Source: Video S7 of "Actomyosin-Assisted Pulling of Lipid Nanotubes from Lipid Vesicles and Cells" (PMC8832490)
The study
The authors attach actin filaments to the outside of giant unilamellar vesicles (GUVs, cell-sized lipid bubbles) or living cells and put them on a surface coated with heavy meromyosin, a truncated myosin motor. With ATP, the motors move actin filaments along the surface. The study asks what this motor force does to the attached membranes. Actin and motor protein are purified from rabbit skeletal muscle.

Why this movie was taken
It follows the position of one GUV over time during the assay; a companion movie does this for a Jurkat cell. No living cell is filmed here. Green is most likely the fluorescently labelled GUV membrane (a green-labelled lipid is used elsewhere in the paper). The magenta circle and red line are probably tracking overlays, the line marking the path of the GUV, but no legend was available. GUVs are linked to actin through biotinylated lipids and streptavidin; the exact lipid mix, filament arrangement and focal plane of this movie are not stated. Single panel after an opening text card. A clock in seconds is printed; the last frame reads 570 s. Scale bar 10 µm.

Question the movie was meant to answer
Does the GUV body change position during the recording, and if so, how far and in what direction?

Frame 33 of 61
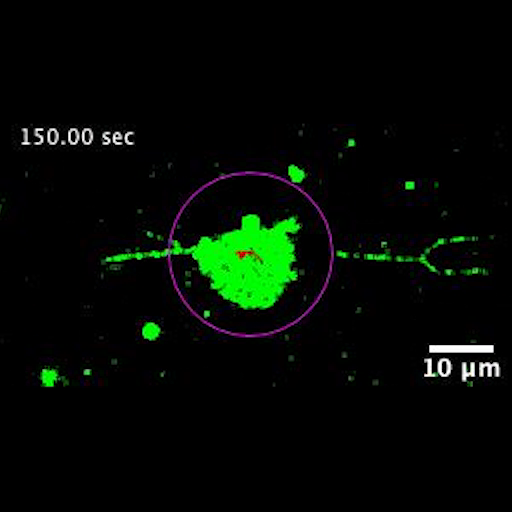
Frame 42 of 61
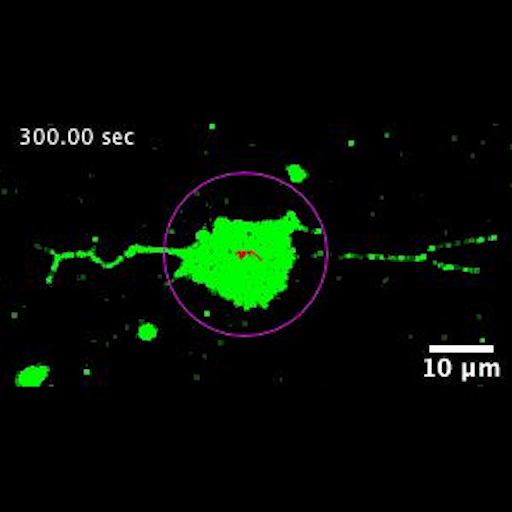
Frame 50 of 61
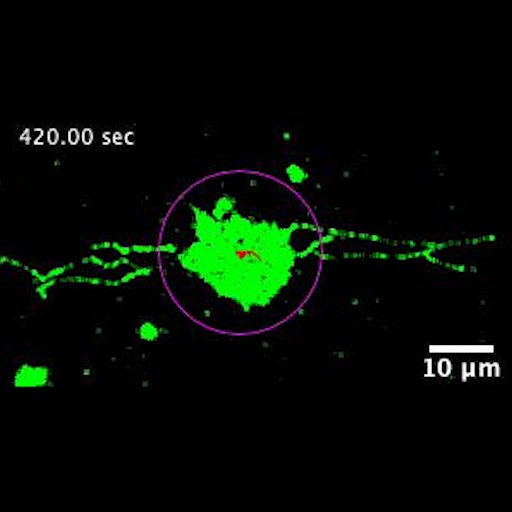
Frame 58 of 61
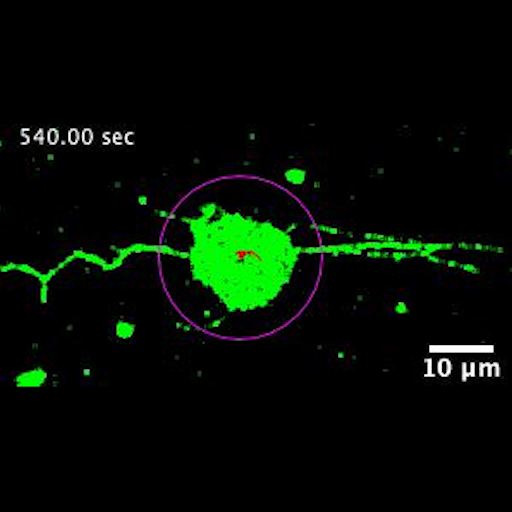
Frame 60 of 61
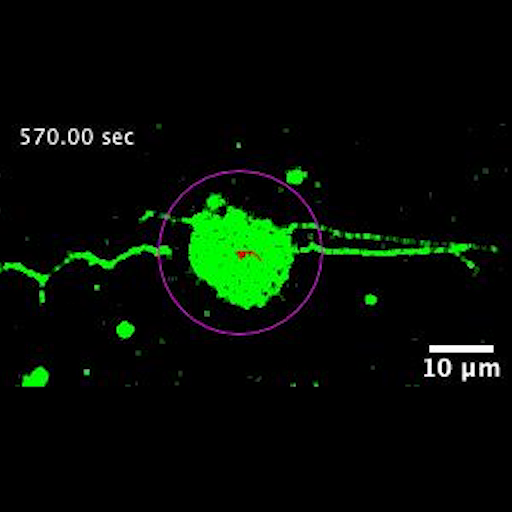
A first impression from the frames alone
Trunk returns to the same kink and fork after its strands split and rejoin. Seen: a downward kink near mid-trunk lies at almost the same spot at 300-360 s and again at 540-570 s, and the distal fork stays within 1-2 µm from 360 s, although the trunk was three strands at 420 s and loop-bearing at 450-480 s. Known: fluid membrane tubes under tension should straighten and lose bends. Inference: the corners are fixed sites on the surface (engaged or stalled filaments, inactive rigor-like motors, adhesions) that outlast the tubes running between them, so the motor bed holds a spatial memory of the network.

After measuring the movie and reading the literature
One tube bend stays put while neighbours rearrange
In one recording of membrane tubes pulled from an artificial vesicle by myosin-driven actin, a bend keeps nearly the same place in 9 of 11 images while tubes around it split and rejoin, whereas the nearby fork slides and settles like an ordinary three-way tension junction; what holds the bend was not imaged.

What holds the bend was not tested: this recording has no actin channel, and a general memory failed its nearest test, since junctions in the large vesicle network mostly do not persist.

Membrane tubes drawn from a vesicle are fluid and under tension. They straighten, and where three meet they slide until their angles reach 120 degrees. A bend that stays needs something to hold it.

The bend is seen. Of 11 independent images from 270 to 570 s, a strand passes within 0.3 µm of the same height at the kink in 9; at 450 and 480 s it is 4-6 px away. The five images the first reader named all show it. Debris drift cannot explain it. The main trunk itself bends there in 6 of 11; other strands keep the site at other times, and at 510 s only a faint one does. The site looks held, not vacated and found again. It is not unique: the trunk stretch nearer the body is just as persistent, so the hold could be spread along the tube.

The fork is different. It slides 6-7 µm while tubes grow, then settles, and its angles lie within 15 degrees of 120 in 8 of 11 images, the other three not giving clean arms. Force balance predicts this for a free junction.

Timing shrinks the claim. The paper labels images of this recording 25, 37.5 and 40 s where the movie reads 270, 420 and 570 s. An interval near 2.5 s also makes the tip speed, judged by eye, about 0.9 µm/s, like the reported gliding speed; automatic tip tracking failed. The hold is then about 25 s.

A stalled membrane-bound filament is one inference. In the actin-only movie, 27% of 268 filament objects have a spot bright for about 23 s, against 1% in a control, but that is a different preparation. Dead HMM heads are a known obstacle, though the authors purified against them.

No other movie of the four opened shows a lasting kink. In the vesicle network, vacated sites are re-occupied 23% vs 13% for matched sites, one movie only. One Jurkat Y stays in place, within 3 px in 15 of 23 frames.

The paper prints the kink in Fig. 2e and S9 without comment. Lasting points joined by sliding junctions are described for plant ER; what is left as new is one example on purified motors. Deciding test: image actin and membrane together at the true frame rate, and ask whether each lasting bend carries a stalled filament and dissolves when dead heads are blocked.

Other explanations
Tube stuck along a stretch (bent filament bundle or general adhesion) and not pinned at a point: about 30%, and a form of (1); for it, the whole x = 122-159 stretch is also occupied in 11 of 11.
Chance coincidence of drifting kinks: about 10%; against it 9 of 11 images, but the site was picked after the fact and no null model was run for it.
Stage drift or duplicated frames: under 3%.
Fluorescent debris under the tube: about 7%; patch brightness 45 at 180 s, before the strands reach it; signal is a continuous bent line.
A third tube below detection pulling the kink: about 10%; the movie is thresholded and saturated. Fig. 2e, less processed, shows no third arm at 25 s, one image only.
Segmentation dropouts faking re-occupation in S4: partly true; 40% vs 18% fell to 23% vs 13% with an intensity gate.

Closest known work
Nearest opened: PMC5216105 (passages), plant ER review citing Lin et al. 2014: static persistent points plus mobile three-way junctions, tending to a Steiner network. Same: lasting points versus sliding junctions. Different: living cell with anchor sites, not a purified motor bed. Left as new: one example of a held bend in an HMM-actin-GUV system.
PMC10339789 (opened, a check, passages): force balance gives 120-degree junctions in fluid nanotubes; accounts for the fork.
PMC6494787 (opened, a check, passages): dead HMM heads are obstacles to actin sliding; no membrane.
PMC4557341 (opened, a check, keywords): KIF1A tubes; growth mode attributed to how strongly microtubules are anchored; no lasting kink in passages read.
PMC8832490: the source, opened. PMC9719553: not opened, abstract only, pinning of gliding microtubules.

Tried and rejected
Against the reading:
- S4 junctions as fixed sites: rejected. Recurrence within 3 px falls from 0.36 (one frame) to 0.06 (20 frames; mid-tube baseline 0.03); tube persistence at junctions only slightly above mid-segment (0.28 vs 0.21).
- Kink uniquely persistent: rejected; the trunk stretch nearer the body is too.
- 11 of 11 as a strict count: narrowed to 9 of 11 at x = 110.
- Site vacated and found again: not shown; signal stays.
- Fork as surface anchor: rejected. Fork within 1-2 µm: nearer 2.3 µm.
- 300 s of persistence: probably about 25 s.
- S4 40% vs 18%: cut by an intensity gate to 23% vs 13%; CI of difference 6-15 points resamples frames of one movie, so neighbouring pixels and frames are not independent.
- Automatic tip tracking: non-monotonic, not usable.
- S12 Y tracking: 8 of 23 positions are outliers, which I attribute by eye to detector noise.
The search covers openly licensed papers only.

